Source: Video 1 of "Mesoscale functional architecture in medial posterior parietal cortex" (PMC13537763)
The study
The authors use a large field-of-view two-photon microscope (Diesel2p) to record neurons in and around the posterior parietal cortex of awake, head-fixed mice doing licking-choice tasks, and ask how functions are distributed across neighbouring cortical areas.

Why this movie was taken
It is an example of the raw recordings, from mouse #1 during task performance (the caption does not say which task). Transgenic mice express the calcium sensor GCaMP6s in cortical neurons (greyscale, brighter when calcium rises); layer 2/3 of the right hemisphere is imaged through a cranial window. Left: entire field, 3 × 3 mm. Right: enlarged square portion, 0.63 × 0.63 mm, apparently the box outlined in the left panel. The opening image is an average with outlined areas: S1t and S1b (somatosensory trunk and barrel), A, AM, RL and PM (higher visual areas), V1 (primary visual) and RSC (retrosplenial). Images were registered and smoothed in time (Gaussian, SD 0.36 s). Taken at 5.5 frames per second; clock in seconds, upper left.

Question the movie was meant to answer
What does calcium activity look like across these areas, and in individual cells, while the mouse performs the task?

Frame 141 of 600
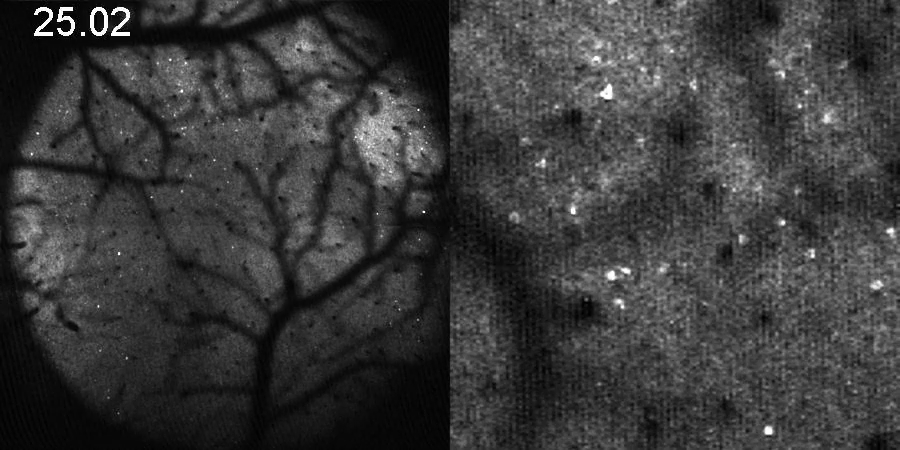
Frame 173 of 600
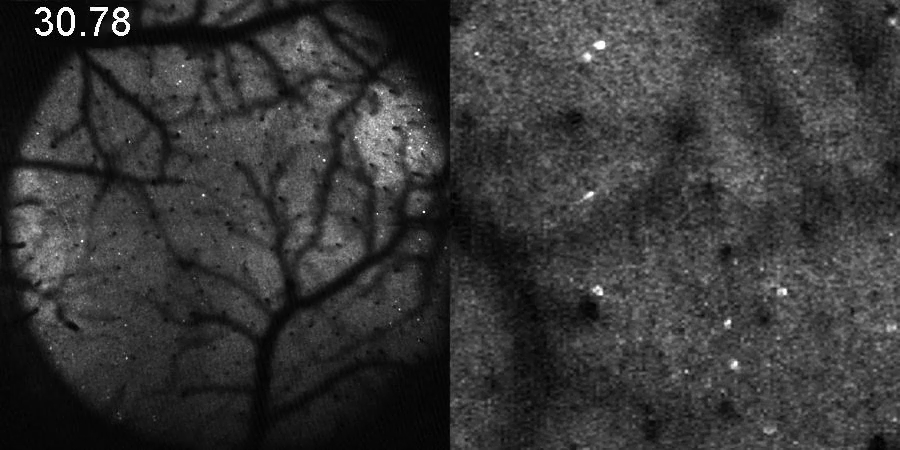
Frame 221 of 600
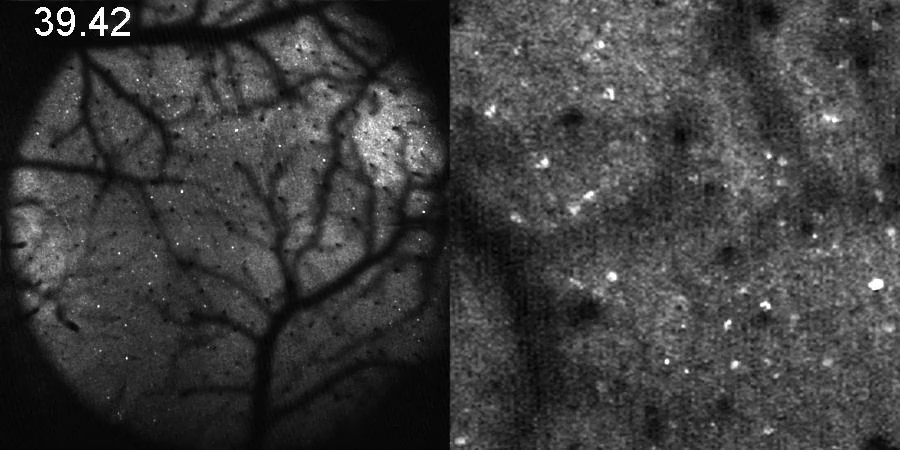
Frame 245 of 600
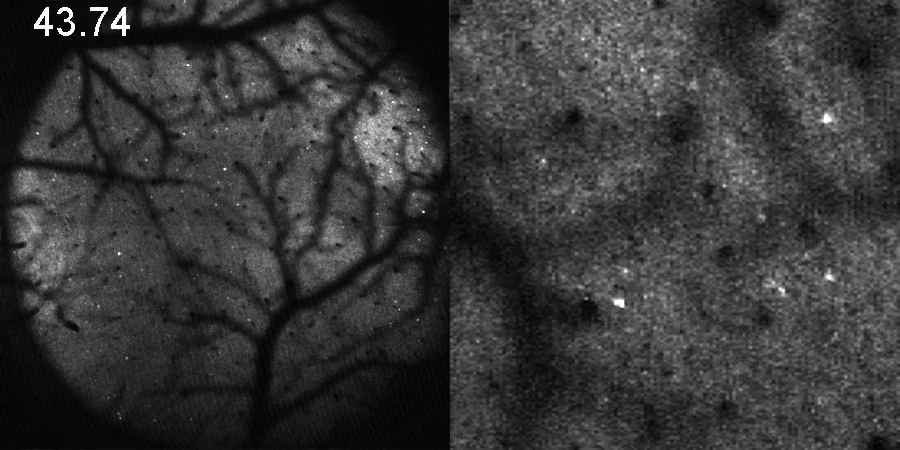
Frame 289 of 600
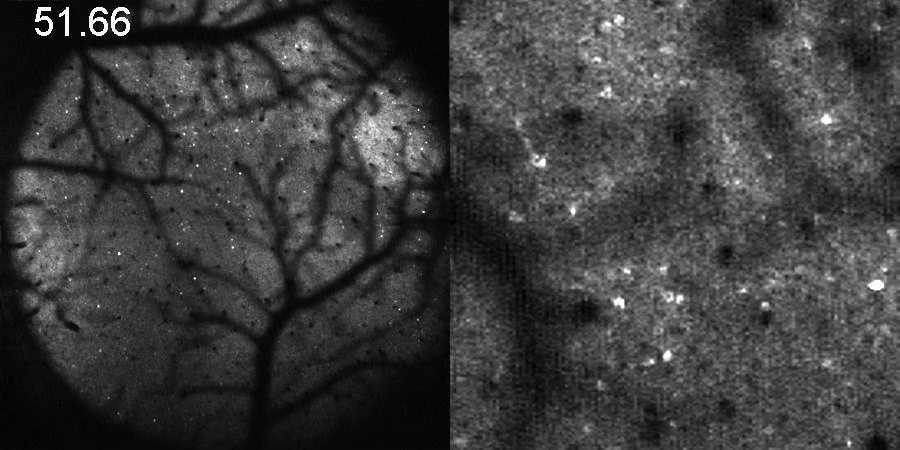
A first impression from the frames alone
The late group of one family changes membership after about 70 s while a shared core stays. Seen: after the swells near 25.6, 33.7, 52 and 66 s, the lateral pair lights with the third partner (frames 154, 188, 299, 376). After the swells near 73.6, 85 and 95.8 s the pair is not evident. A soma in what appears to be the third partner's position still lights (frames 427, 483, 541), now with the vessel-side soma. The soma about 70 µm from the vessel-side cell appears in both periods (frames 376, 427, 483). So a core persists while individual partners swap, and the change looks like a step rather than trial-to-trial noise. Inference: a task block, outcome or strategy change, adaptation, or fast representational drift within a session. The notes grouped these swells as one family and did not describe the switch. Positions were read from small images.

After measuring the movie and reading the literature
A cell-group change that may be trial type
One neuron fell silent and one weakened beside a steady partner in the last three of seven events, and this fits a change from trials without a film to trials with one about as well as a change over time, so drift is not shown.

This movie shows layer 2/3 activity in a mouse doing a licking task; in the vision task it sees a natural film or a black screen, then licks left or right. The reader saw a group of cells in the trunk somatosensory cortex and area A apparently swap members after about 70 s.

The seen part is narrower than claimed. Cell R of the pair was strong in 4 of 4 early events and in 0 of 3 late ones. The third partner fired in all seven, in the same place. The other pair cell did not vanish but fell to about half, and the vessel-side cell was active in all seven, so it did not join late. One cell is lost, one weakened, and no named cell is gained. Landmarks show no shift in position or focus.

The cause is untested. The movie has no behaviour record, and no known trial type occurs on both sides of 70 s, so time and trial type cannot be cleanly separated.

Trial type is still the better reading. Visual neurons fire in a fixed order during the film, and that order appears seven times in the movie, well above shuffled controls. It precedes none of the four early events and two of the three late ones. Counting all eight events in which the third partner fired, R is strong in 4 of 5 without a film and 0 of 3 with one. That rule fits seven of eight and fails at 96 s. A step at 70 s also fits seven of eight and fails at 10.4 s, where the third partner fired, weakly, without the pair. The paper's Video 3 tips the balance. In its average of film trials, the same third partner responds to right choices and R scarcely does, so R's silence at 75 and 86 s needs no drift.

Other measurements went against me. I first took the whole population at 40 s as showing the late pattern before 70 s. The film began at 38.5 s, so the choice should fall near 42.5 s, and with that alignment the likeness disappears. The 74 and 85 s events were no closer to the 40 s event than to the early ones in the box, and the 10 s event gave opposite answers in and outside the box. Movement or reward could be the actual variable; in the vision task a right lick after the film is an unrewarded error, so stimulus and outcome are tied.

Parietal cells that respond differently around the same lick depending on stimulus and outcome are known. This is probably an ordinary example, but a real change over time remains possible.

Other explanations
1. Real change over time at about 70 s (drift, adaptation or strategy): about 20%. For: fits 7 of 8 events; best of 35 splits; event 96 has the late form with no film. Against: third partner without the pair at 10.4 s; film type changes at the same point; Video 3 already predicts R's silence in film + right trials; L never drops out and the vessel-side cell is not new.
2. Movement, posture, licking vigour or outcome rather than the stimulus itself: about 15%, inside the 60% for trial condition. For: event 96; activity in visual pixels at 86-95 s without a film sequence; the paper reports posture-related activity. Not separable here.
3. Chance over few events: about 15%. For: eight events, four fully separating cells. Against: outside the box, where none of the named cells lie, within-early 0.27 and within-late 0.21 exceed cross 0.04.
4. Z-shift, registration or cell misidentification: about 5%. Against: a check and the unchanged third partner. Misidentification does apply to the neighbour 'core' soma.

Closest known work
Nearest opened: PMC6030204 (passages). Mouse PPC neurons differ between hits and false alarms, that is, the same lick response with different stimulus and outcome. Same kind of effect; differs in task (go/no-go) and area. Left as new: only this example in S1t/A during left-right licking, with inferred trial labels.
PMC13537763 (source, opened): choice and vision selectivity in this field; no statement on these cells or a step.
PMC5663966 (opened, passages): PPC activity modulated by previous outcome, previous choice and current choice, with similar anti-bias trial rules; joystick task.
PMC7392606 (opened, passages): PPC drift over days, not minutes.
PMC10102117, PMC8376248: abstracts only; mixed selectivity in navigation, and ensemble stability over weeks.

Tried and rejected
Withdrawn after rechecking: the 40 s population comparison as evidence that the late pattern predates 70 s; it vanishes when aligned to film onset + 4 s. With that alignment, event 96's likeness to 74/85 rather than to the early events is also not significant in the box (0.09, -0.04 to 0.21), though it remains outside (0.09, 0.03 to 0.15).
Drift or focus change and duplicate frames: none found. A left/right pattern decoder from Video 3 marks left-choice events near 2, 17, 60 and 104 s but did not mark right choices cleanly, so it was not used to label them. A correlation-based film score had a loose null and was replaced by the ordered-sequence score, which finds seven clear cases. No shared pre-choice black-screen pattern, so 'no film' means only that the film sequence was not detected. Patch traces did not separate outcome.

